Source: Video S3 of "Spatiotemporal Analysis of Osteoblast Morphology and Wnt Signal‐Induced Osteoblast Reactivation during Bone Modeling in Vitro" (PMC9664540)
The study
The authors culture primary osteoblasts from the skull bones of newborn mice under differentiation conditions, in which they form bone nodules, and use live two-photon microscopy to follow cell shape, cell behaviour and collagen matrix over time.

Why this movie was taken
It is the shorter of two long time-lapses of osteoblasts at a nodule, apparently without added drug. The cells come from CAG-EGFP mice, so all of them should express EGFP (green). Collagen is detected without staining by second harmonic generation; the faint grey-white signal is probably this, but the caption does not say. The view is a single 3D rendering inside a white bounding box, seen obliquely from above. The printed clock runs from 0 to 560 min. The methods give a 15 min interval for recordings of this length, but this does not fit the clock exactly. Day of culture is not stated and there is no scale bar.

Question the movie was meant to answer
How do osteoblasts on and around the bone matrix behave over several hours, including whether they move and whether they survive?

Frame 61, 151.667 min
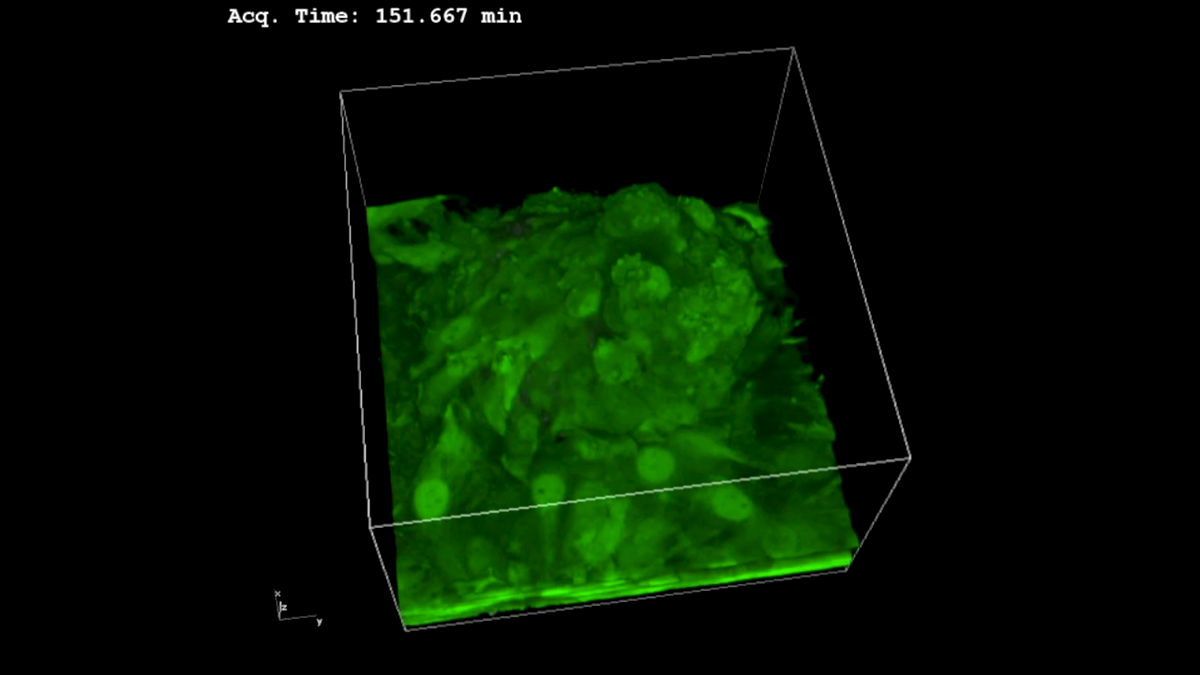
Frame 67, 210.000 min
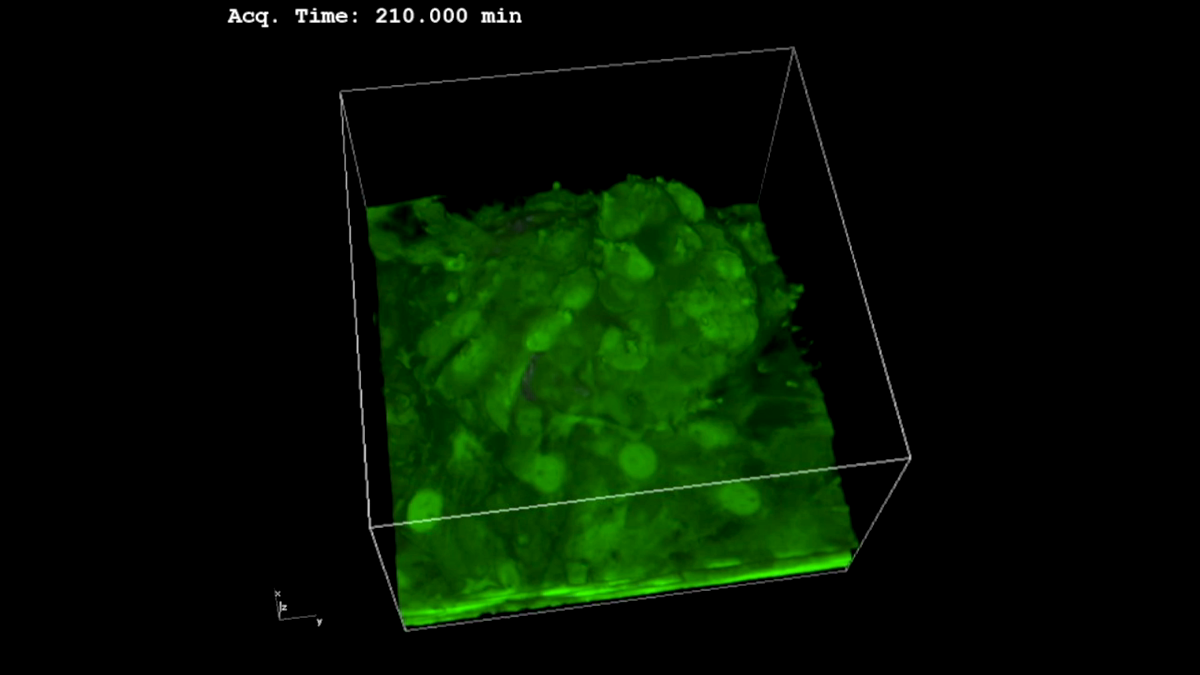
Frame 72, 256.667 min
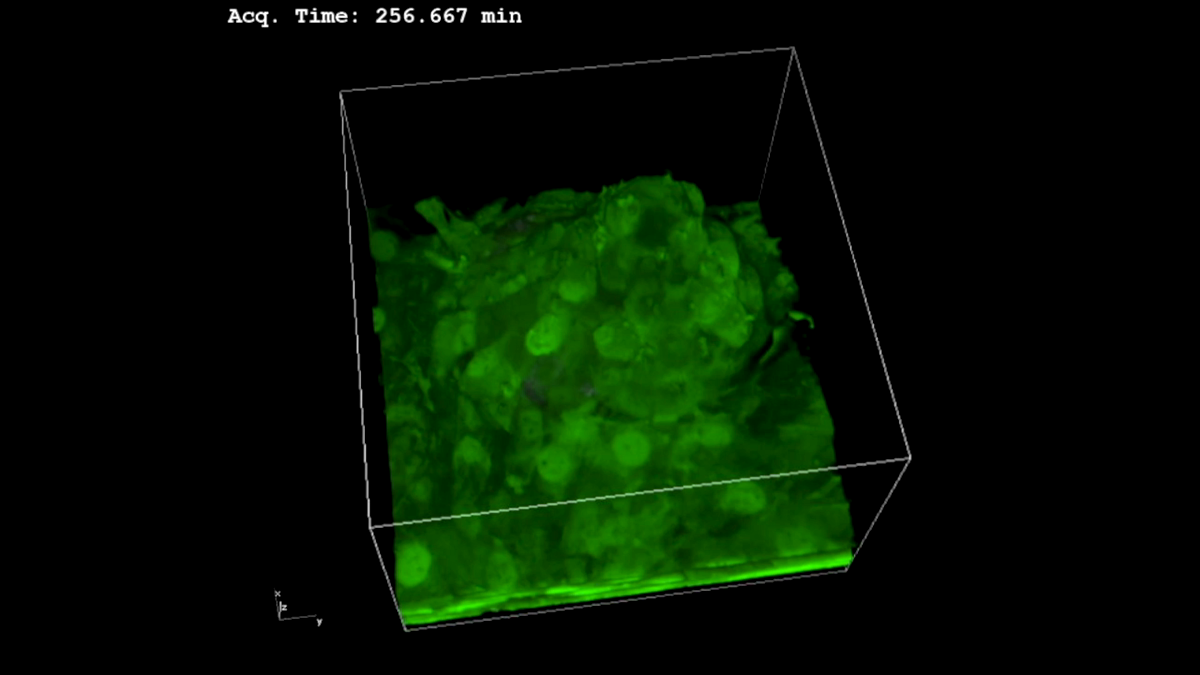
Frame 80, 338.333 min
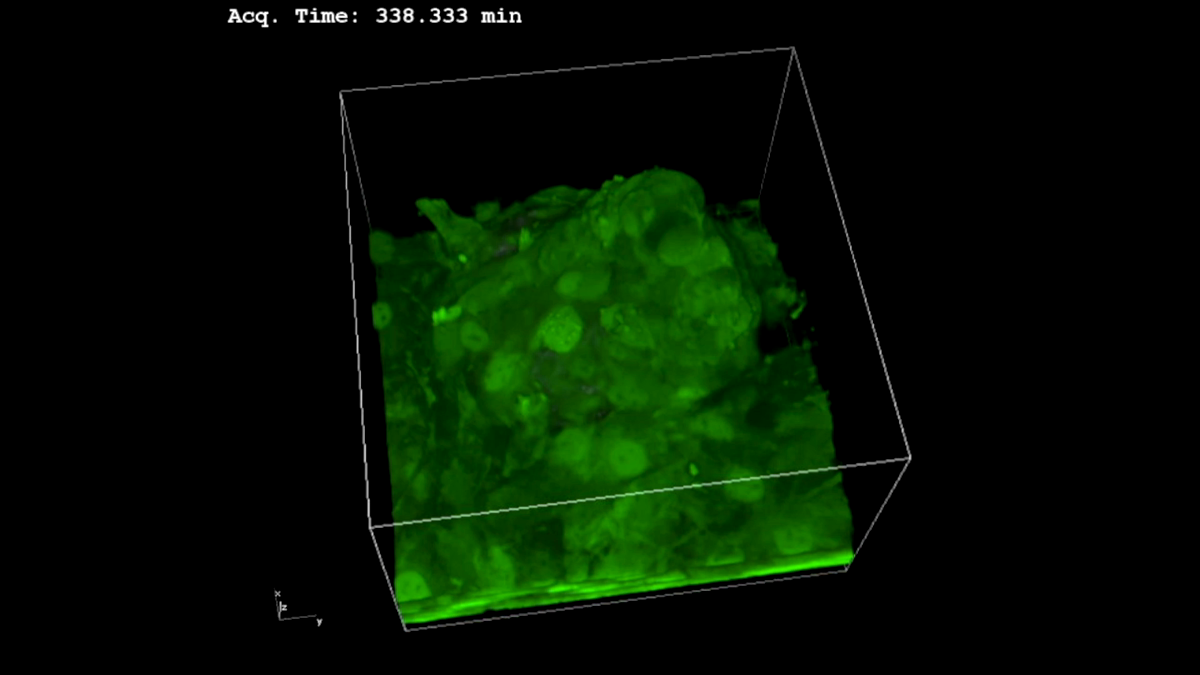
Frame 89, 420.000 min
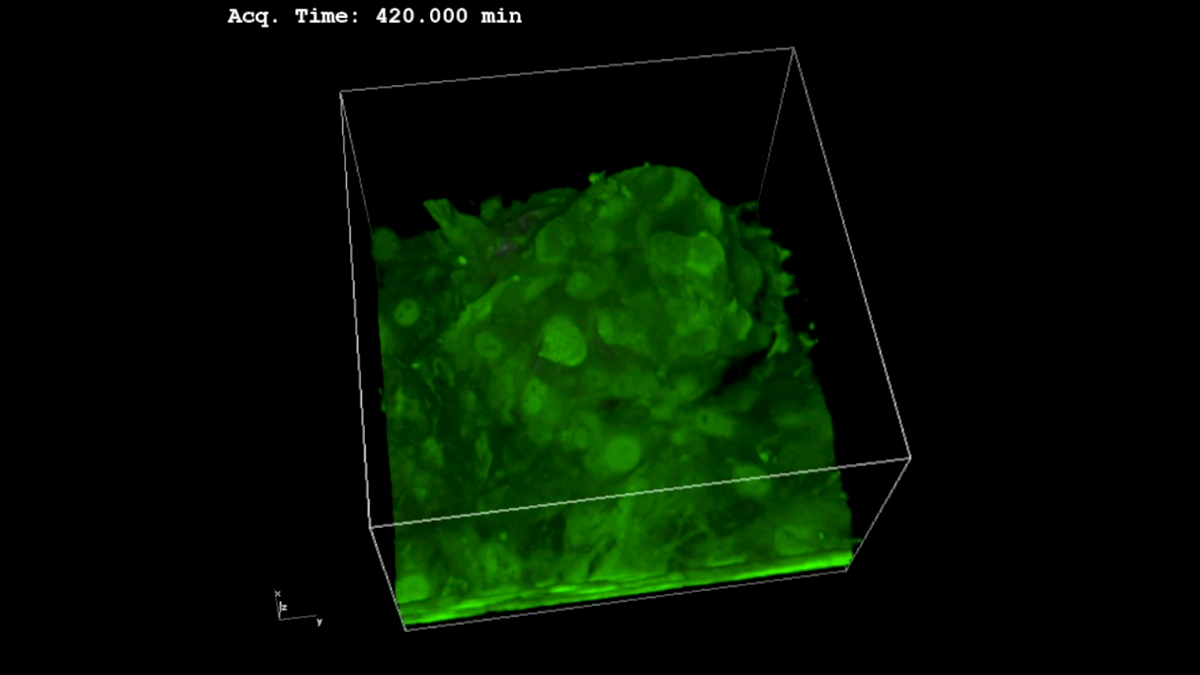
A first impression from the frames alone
The nodule rises, rounds up and parts from its cell sheet on one side within hours. Frames: the low mound at 0 min becomes a taller, rounder body. A slit at one side of its base opens to a hole (about frame 80), then a cleft (frames 86-103). The far sheet margin and the base layer hold their height. The dark crest hollow moves up and toward the cleft side by roughly two nuclear widths, while mid-slope cells move much less. Inference: the nodule is being compacted, peeled or rolled by cell tension, like a sheet retracting into a spheroid, and the lift is uneven. Local swelling from fluid or matrix beneath is an alternative. This nodule-scale event is larger than the single-cell behaviour the movie was made to show, and could reflect culture ageing or imaging stress.

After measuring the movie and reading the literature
A bone nodule steepens as its edge opens
In one cultured bone nodule filmed for nine hours, a real hole opens in the cell layer along one side of the base while the top edge climbs slightly in the picture, but a single tilted view cannot tell lifting from cells crawling or the nodule shifting backward.

What cannot be tested comes first. This is one nodule in one tilted rendering, with no raw stacks, no fixed markers, no contractility drug and no unimaged control. No cause can be tested.

The first reader saw the nodule rise, round up and part from its cell sheet. The pixels support a smaller version. The file holds about 22 distinct renders after a title card. Across them the crest silhouette climbs about 30 pixels, somewhat less than one nucleus, while the middle of the far margin mostly stays within about 10 pixels. The back-left margin does not hold; it drops when a flat cell leaves.

Whether this is height is open. With a camera fitted to the drawn box, the climb is about a fifth of the box height at fixed depth, but a backward slide of 8-10% of the box at constant height gives the same picture. The stacks were aligned by hand. The dark hollow used as a marker appears only after the start, changes its borders, and moves about one nuclear width, not two.

The gap is real. Near-black pixels beside the base go from none to about 2,000, with first holes at 70-93 minutes and a partial closure before growth. Bleaching does not explain it: the nearby sheet loses a third of its brightness in 93 minutes while the nodule barely dims, and later does not dim as the gap widens. The box edge becomes visible through the hole. Shadow right under the overhang is not excluded.

My best reading, at about 45%, is edge remodelling by crowded, motile cells, with the layer on one side pulling open. Collagen is covered and uncovered at the front. Three results go against it: climb and gap develop together; the optical flow, which failed its visible check, points up-image in nodule and side sheet alike; and in the control video S5 a dark gap grows under a lifting layer over 59 hours. The S5 gap may be filled with unlabelled matrix, and S5 has an alignment jump. S6 shows no gap, so 1 of 2 other movies measured shows something similar; S4 shows none by eye.

The paper cites this movie for motility and survival only. PMC6759523 already describes tissue-level motion and compaction of nodules in mouse calvarial cultures, over days and in plan view. What is left as new is one side gap opening within hours, and a possible height change that needs the raw stacks.

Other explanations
1. Bodily lift or compaction by tissue contraction (the first reader's view). About 30%. For: climb and gap together; S5 gap; published compaction; shared upward flow (unreliable). Against: under one nucleus and may be a backward shift; no matrix marker shows the core moving; S6 and, by eye, S4 show no gap.
2. Backward shift or imperfect hand alignment producing the climb. About 15% as main cause of the climb. For: misalignment was 'adjusted manually'; S5 jump; shared upward flow including the sheet. Against: most of the far margin stays within about 10 px; the back collagen patch stays at x 505-511, y 240-245 from 362 min, although it wandered by about 20 px earlier and changes with occlusion. This cannot make the hole.
3. Bleaching or two-photon shadow making the gap. Under 10%. Against: nearby sheet does not dim as the gap grows. Shadow right under the overhang is not excluded.
4. Swelling by fluid or matrix beneath. About 5%, untested. S5 shows no collagen, so its gap could be matrix-filled.
5. Photodamage or culture ageing as trigger: not testable.

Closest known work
Nearest, opened: PMC6759523 (abstract, matched passages and the collagen-dynamics section). Same: mouse primary calvarial osteogenic cultures filmed live; nodules move relative to each other as tissue-level motion, nodule collagen compacts inside its earlier outline before mineralization (their Fig. 3A, B), and cells constantly pull on fibrils. Different: days rather than 9 h, plan view, collagen labelled. Left as new: a basal side gap opening within hours in one nodule, and a possible height change; neither is described in the passages read.
Not opened, abstracts only: PMC9852429 (aggregation of human iPSC-derived cells in collagen gel, no detachment in the abstract) and PMC6525826 (spontaneous spheroids from mouse compact-bone cells, no nodule).

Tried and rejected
Optical flow: summed shifts crest -38, right face -59, side sheet -36, front lip -37, far margin -12 px vertically. Its direction speaks against my reading, but I do not rely on it: a foreground nucleus that by eye moves about 75 px right by frame 62 is summed at only 12-34 px, so it fails its visible case. Bleaching or display threshold as cause of the gap: rejected. Front collagen patch as a fixed marker: rejected, its centroid wanders with occlusion. S5/S6 crest height: not readable, my mask was cut at y=290; shoulders and underside used. Micrometres: no scale. The nodule's front base was not tracked.

